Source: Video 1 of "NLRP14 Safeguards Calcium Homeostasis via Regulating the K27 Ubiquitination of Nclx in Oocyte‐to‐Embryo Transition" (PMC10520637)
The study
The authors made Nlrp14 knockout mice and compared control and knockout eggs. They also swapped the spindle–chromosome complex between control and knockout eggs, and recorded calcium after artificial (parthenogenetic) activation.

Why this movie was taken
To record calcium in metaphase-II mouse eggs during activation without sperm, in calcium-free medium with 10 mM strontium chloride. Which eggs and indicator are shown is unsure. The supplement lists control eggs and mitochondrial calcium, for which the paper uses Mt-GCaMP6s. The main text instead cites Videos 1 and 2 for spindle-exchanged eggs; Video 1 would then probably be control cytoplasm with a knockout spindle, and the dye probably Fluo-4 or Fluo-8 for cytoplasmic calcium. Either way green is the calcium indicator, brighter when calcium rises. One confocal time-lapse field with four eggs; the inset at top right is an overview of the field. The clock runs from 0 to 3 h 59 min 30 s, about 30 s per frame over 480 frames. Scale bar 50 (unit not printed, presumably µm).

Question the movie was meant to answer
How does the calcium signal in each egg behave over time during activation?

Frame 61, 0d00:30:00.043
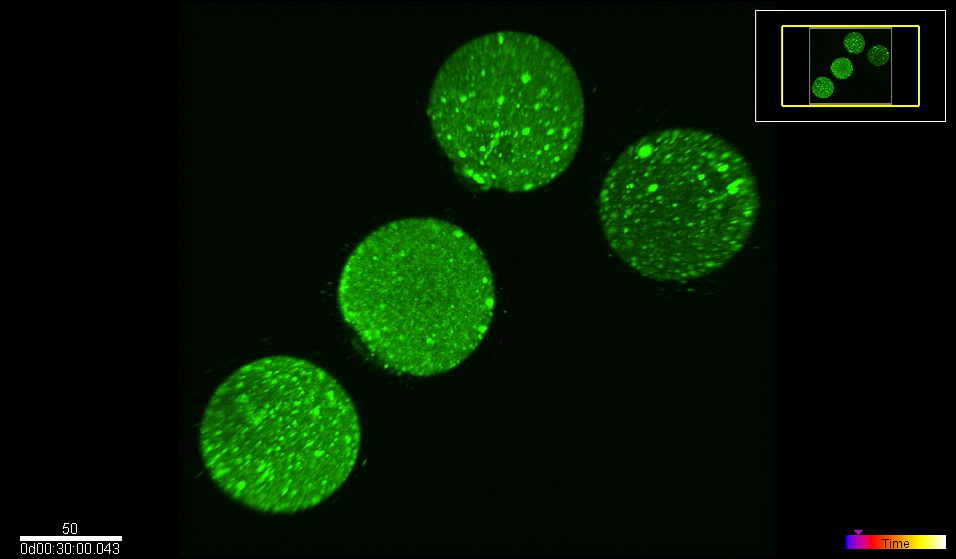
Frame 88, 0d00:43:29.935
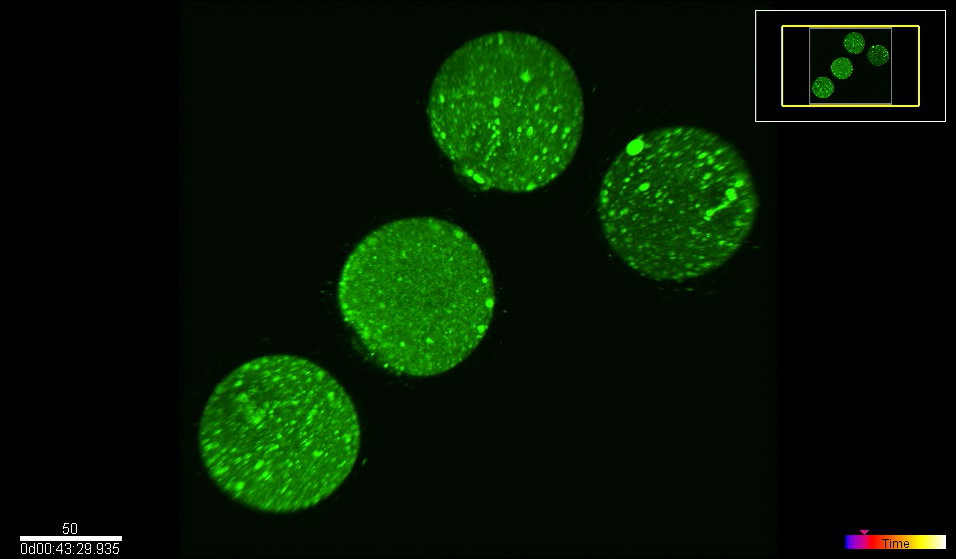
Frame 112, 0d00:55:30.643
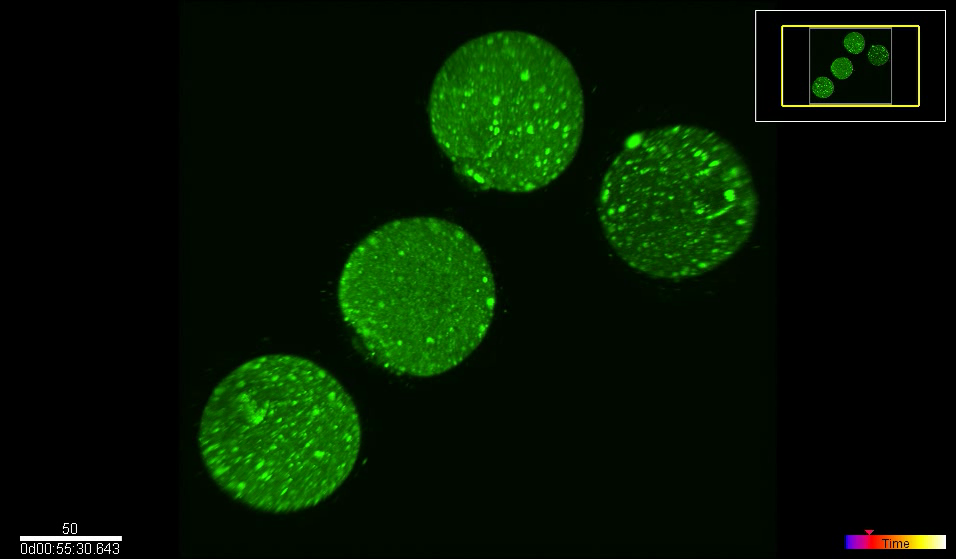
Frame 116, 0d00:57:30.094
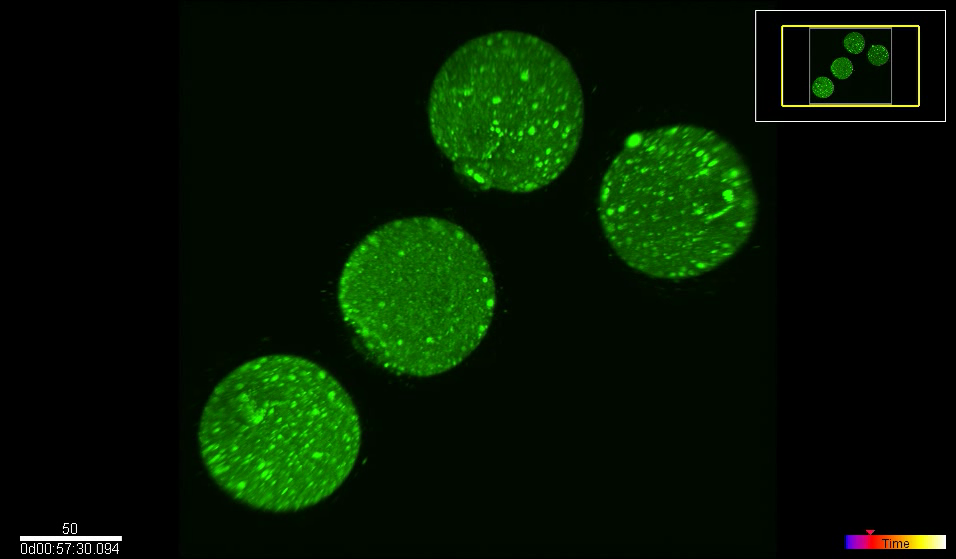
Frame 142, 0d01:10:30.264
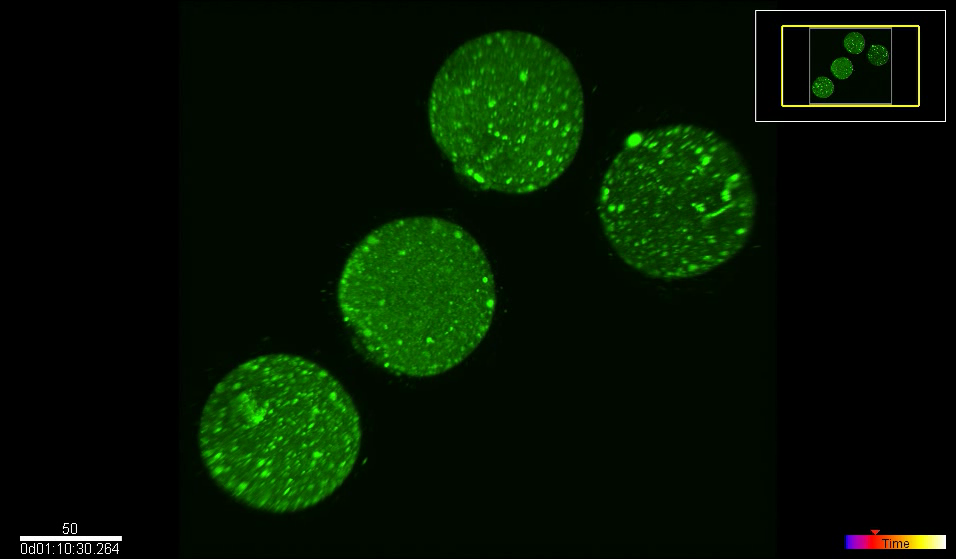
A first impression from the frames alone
A loose patch becomes a sharp-edged body at the time expected for second polar-body extrusion. Seen: early on this egg has a darker, puncta-poor patch here. A loose cluster appears beside it by about 0:14-0:30. It becomes denser, and by about 1:35-1:45 has a crisp convex edge on the side facing the egg centre. It keeps its position for over two hours and rounds up late. The notes record that it barely brightens when the egg releases calcium. Established: an organelle-poor cortex commonly overlies the metaphase-II spindle, and activated mouse eggs usually extrude the second polar body within the first hours. Inference: this may be a polar body seen face-on, with the sharp edge as its boundary. If so, this egg left meiosis II well before the dimmest egg formed its lobe, and the repeated note that no egg shows a new polar body would be wrong. A tight organelle cluster remains possible.

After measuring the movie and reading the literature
Fading egg unmasks a body already there
In one of four eggs in this movie, a bright body that seems to form like a second polar body is better explained as something already there in the first minutes that becomes visible because the egg around it fades about threefold; what the body is cannot be told from this movie.

No DNA, membrane or raw z data exist for this body, so its identity cannot be tested. Everything below concerns one body in one of four eggs.

The first reader saw a loose cluster condense into a sharp-edged body at about 1:35-1:45 and asked whether it was a second polar body. The body is real, about 16 µm wide, and the largest bright patch in its egg. Its formation is not supported.

Its brightness hardly changes (160 at frame 5, 140 at 100, 151 at 300) while the egg falls from 173 to 67. The egg's own brightest puncta fade too, 244 to 134. The body therefore emerges because everything around it fades. Its edge stays at 15.5-16.5 px from frame 6 to 350. Its late texture matches frames 6-45 at 0.52-0.59, above all 208 other placements. An unchanging body combined with the fading egg reproduces most of the sharpening.

Some measurements go the other way. The early edge alone is not above its null until about frame 60. A second texture test that allows shifts matches other patches of the egg equally well early on. The model overpredicts early contrast, and the body brightens about 8% from frame 100 to 200. A modest real change is possible.

The body rises less than all seven control discs in 11 of 11 calcium releases, and less than egg pixels of the same brightness in 11 of 11, though the last two differ little. That goes beyond simple masking in a projection, but the body is not silent. Old fragments beside the top egg also respond weakly, yet they fade; the right egg's bright oval keeps its level yet mostly responds. The right egg's late lobe responds fully at its one testable release. Comparators are thus too few and too varied to identify the body.

The favoured reading is a pre-existing first polar body or fragment, seen in front of or behind the egg in what appears to be a perspective projection (inference from streaks). A fixed organelle cluster beside the spindle is the main rival: Figure 5A shows mitochondria massed beside a dark region. A donor spindle body under the zona is possible, since Methods place it there 30 minutes before activation. A second polar body formed during the movie is about 7% likely; the one in Video 3 visibly bulges outward. This egg gives no evidence on when it left meiosis II. The paper does not discuss the body.

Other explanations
1. Second polar body formed about 1:35-1:45 (first reader): about 7%. For: size and timing plausible; egg is clearly oscillating. Against: flat brightness, edge radius and texture already there; no outline step or protrusion. Comparators: Video 3 extrusion about frames 190-235; the right egg's late lobe, not proved to be a polar body, rises with its egg at its one testable release (31->49, 38->55).
2. Fixed cortical cluster of mitochondria or trapped dye beside the spindle: about 22%. For: puncta-poor patch next to it; Figure 5A shows mitochondria massed beside a dark, ER-poor region in a control oocyte; PMC7429721 reports mitochondria gathering around chromosomes in activation. Against: it does not fade like the egg's own bright puncta, and responds less than brightness-matched egg pixels; smooth convex edge. This rival also fits presence from the start.
3. Unfused donor spindle body: about 12%. For: complex placed under the zona about 30 min before activation; Figure S5 WTcyto+KOsp traces resemble this movie. Against: unstained; supplement calls these control eggs.
4. First polar body turning into view: small; after about frame 30 the body shifts only 1-2 px.
5. Saturation, splice or duplicates: rejected, <=0.15% saturated, no duplicates.

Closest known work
Nearest opened: PMC7429721 (passages). Same SrCl2 activation, Fluo-4 and microscope type at 2 frames/min; also mitochondria gathering around chromosomes. Differs: passages read do not describe a weakly responding body or unmasking by fading.
PMC3179692 (opened, passages): second polar body extrusion after SrCl2 with cap protrusion and furrow; none seen here.
PMC9337984, PMC10553349, PMC7542019: search results only.
Left as new: nothing biological; only a caution for reading this movie.

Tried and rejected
Egg outline area for polar body loss: 4721->4879 µm2, no step, but too insensitive. Edge contrast divided by egg median appears to sharpen sevenfold: rejected, the denominator fades. Free-shift texture test: not specific early. First lobe ROI lay outside the cell (11 grey), repeated. Video 3 polar body ROIs drift and overlap the egg edge, used only qualitatively. Raw weak calcium response as proof of a separate cell: rejected, because masking predicts it; replaced by brightness-matched pixels.

